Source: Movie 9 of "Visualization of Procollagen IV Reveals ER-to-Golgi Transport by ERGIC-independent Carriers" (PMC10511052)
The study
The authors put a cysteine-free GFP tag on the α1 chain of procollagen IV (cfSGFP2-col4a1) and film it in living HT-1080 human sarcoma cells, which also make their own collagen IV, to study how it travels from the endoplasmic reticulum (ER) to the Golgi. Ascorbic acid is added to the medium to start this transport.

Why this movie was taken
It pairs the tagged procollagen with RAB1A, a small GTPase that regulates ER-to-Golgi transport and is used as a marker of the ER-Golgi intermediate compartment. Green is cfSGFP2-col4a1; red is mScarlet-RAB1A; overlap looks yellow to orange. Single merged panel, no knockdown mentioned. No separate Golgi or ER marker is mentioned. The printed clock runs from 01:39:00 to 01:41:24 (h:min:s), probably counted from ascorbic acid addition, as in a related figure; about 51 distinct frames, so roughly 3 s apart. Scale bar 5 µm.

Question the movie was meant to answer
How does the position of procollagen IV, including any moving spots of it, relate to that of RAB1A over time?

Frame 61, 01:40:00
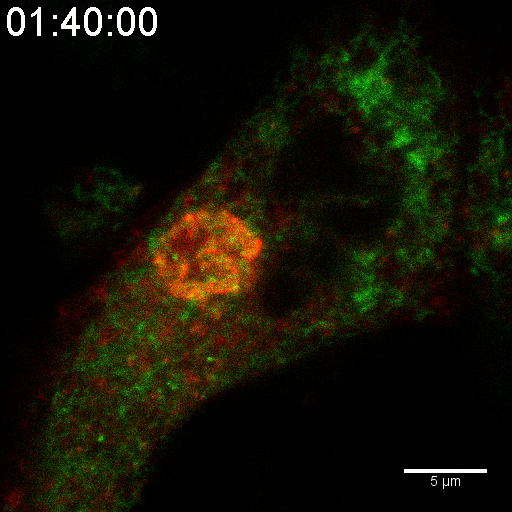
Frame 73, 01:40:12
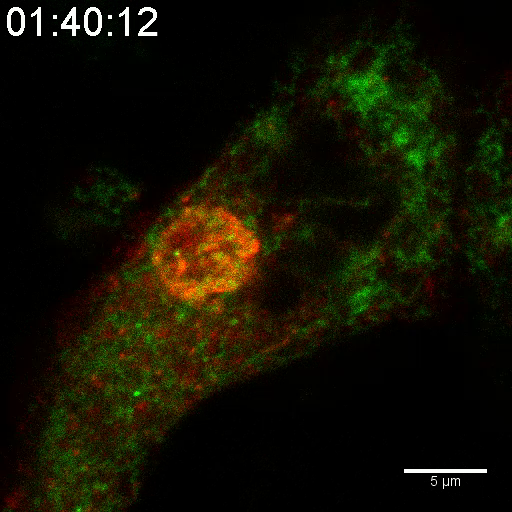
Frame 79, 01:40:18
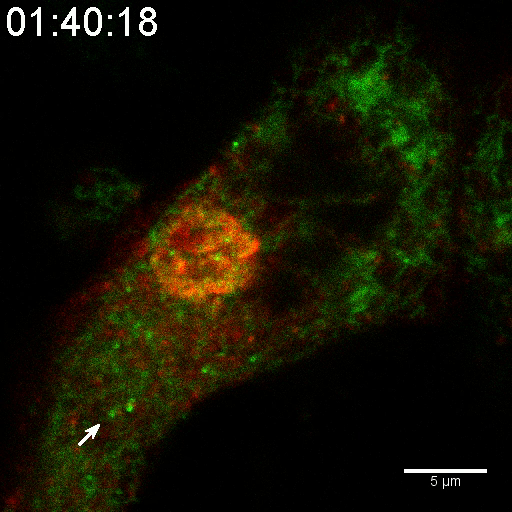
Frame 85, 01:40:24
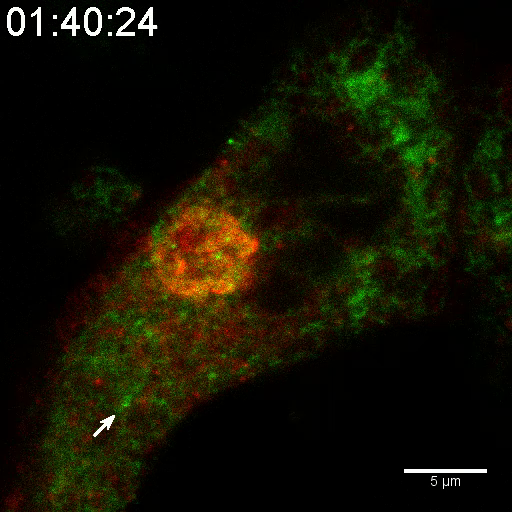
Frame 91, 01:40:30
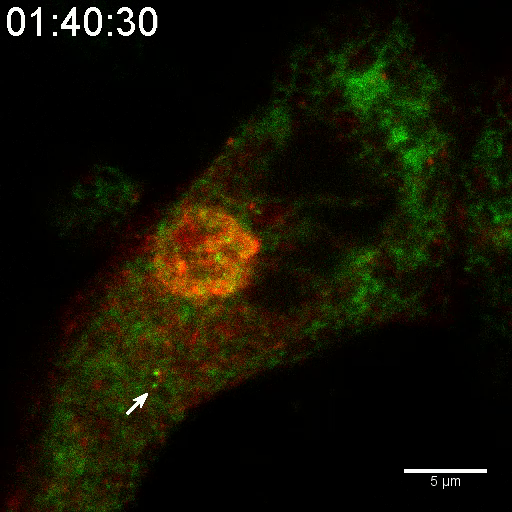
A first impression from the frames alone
A procollagen focus thought to be retained may creep across the cluster while a second focus stays put. Seen: the notes compare neighbouring frames and call this focus retained within about 0.1–0.4 µm. Across the movie the small steps mostly add up in one direction. From about 01:39:54 to 01:41:00 the focus shifts by roughly 1 µm (estimated by eye) toward the procollagen-poor zone, then seems to move partly back by 01:41:18. The focus nearer the nucleus shifts only about 0.3 µm, similar to the cluster as a whole. Inference: a relative displacement of about 0.7 µm in a minute is far too slow for a motor run on a free microtubule. It could be a large cargo carried by cisternal remodelling, lateral movement in a cisterna, or a carrier squeezing through gaps between Golgi elements. A chain of different foci lighting up in turn would look similar.

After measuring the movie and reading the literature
One collagen spot shifts within Golgi-area cluster
In one cell, one small collagen spot shifted by 0.8–1 µm in about a minute relative to its Golgi-like surroundings while another stayed nearly still, but the movie cannot tell slow random wandering from slow directed transport.

The tests that would decide the cause cannot be run here: there is no cis or trans Golgi marker, no depth, and only one image every 6 s. The direction test that could be run is weak. What follows rests on one focus, one reference focus and one cell.

Procollagen IV collects in a juxtanuclear RAB1A-rich cluster, probably the Golgi area. The first reader thought that a focus on its cell-edge side crept about a micrometre while a second stayed put. The displacement is real. The file has 25 distinct images (legend). From frame 55 to 121 the rim focus moved 0.80, 0.96 or 0.91 µm after three registrations, the inner one 0.17–0.27 µm; windows following the focus give 0.78–1.07 µm. It then returned about 0.5 µm, leaving 0.39–0.54 µm by frame 139. Jitter about a fixed point is rejected.

Whether it was carried anywhere is unresolved. Random directions with the same step lengths give as large a net shift in 18–31% of trials. Looking only along the main axis gives 0.046–0.111, but that window was picked by eye, and one frame later the values are 0.21–0.30. Most important, this test would catch a true 0.8 µm drift only a quarter of the time. Slow wandering is my first choice at 45%, slow directed carriage second at 30%. A fast motor run is disfavoured, since the author-arrowed carrier crosses about 5 µm in 6 s.

Several results weigh against a tidy story. The cluster and the procollagen-poor zone move the same way as the focus. The focus disappears at frame 133, and a second one was nearby at frame 55, so a chain of foci remains possible. It is not the only mobile one: 3 of 16 long tracks in and around the cluster ranged 0.9 µm or more. In Movie 10, 3 of 3 bright foci stayed within 0.36 µm, while 3 of 12 tracks, all weaker, ranged 0.68–0.80 µm. Movie 8 was too crowded to judge.

The focus has no RAB1A peak, but sits over RAB1A signal, so its identity is untested.

The source figure of this experiment, Suppl. Fig. 8A, follows a cytoplasmic vesicle, not these foci; Figs 2 and 4 and Suppl. Figs 6-7 do not either. The nearest opened paper, PMC4070021, already shows procollagen bodies progressing slowly through the Golgi. What remains is one tracked procollagen IV example, cause unknown.

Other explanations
1. Slow directed carriage (cisternal remodelling, lateral movement, squeezing through gaps): about 30%. For: near-monotonic y shift, frames 55-121; y-only P 0.046–0.111. Against: partial reversal; no straightness beyond chance; window chosen after viewing. Not excluded because of low power. The named mechanisms cannot be separated.
2. Chain of different foci: about 12%. For: foci turn over within 6 s in frames 1-31; gap at frame 133; second focus at frame 55. Against: similar width; two random positions in an assumed 40x35 px zone would fall within the largest observed step 10% of the time. Foci appearing in order along one structure are not excluded by that test.
3. Local deformation or drift alone: about 8%. For: cluster and procollagen-poor zone move the same way. Against: 0.78–1.07 µm remains after every registration.
4. Sectioning of a body moving in depth: about 5%. For: brightness varies about twofold, gap at frame 133. Not testable in one plane.
5. Noise or repeated frames: effectively excluded.

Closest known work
PMC4070021 (opened, passages; nearest): procollagen bodies reach the cis-Golgi in 2-3 min and progress to the TGN in 12-15 min, while GFP-albumin spreads along the ribbon in seconds. Same: procollagen bodies slow in the Golgi area. Differs: procollagens I and III, fixed/EM and FRAP, no single-focus tracks in the passages read. What is left as new: one procollagen IV focus tracked for about 100 s against a slower neighbour.
PMC10511052 (source, opened): procollagen IV carriers lacking RAB1A; no intra-cluster tracking found.
PMC11930776 (opened, passages): same group's procollagen X carriers, over half RAB1B-positive; delivery, not motion inside the Golgi.
PMC11811055 (opened, passages): other cargoes followed through cisternae over many minutes.
PMC8999060, PMC3397496 (not opened, search text only): reviews mentioning cargo aggregates and cisternal distensions.

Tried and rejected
Windowed cross-correlation underestimated a known shift (0.42,-2.49 instead of 2,-3) and was replaced by normalised correlation. Checks failed for code reasons. Movie 8 tracks not used: crowded, includes non-Golgi signal, output truncated. The procollagen-poor zone was followed by its lowest procollagen/RAB1A ratio; broad, with one jump. My first draft treated the directionality result as evidence of random wandering; the power test shows it cannot carry that, so the claim was withdrawn to 'cannot tell'. The static-jitter test went against pure jitter.

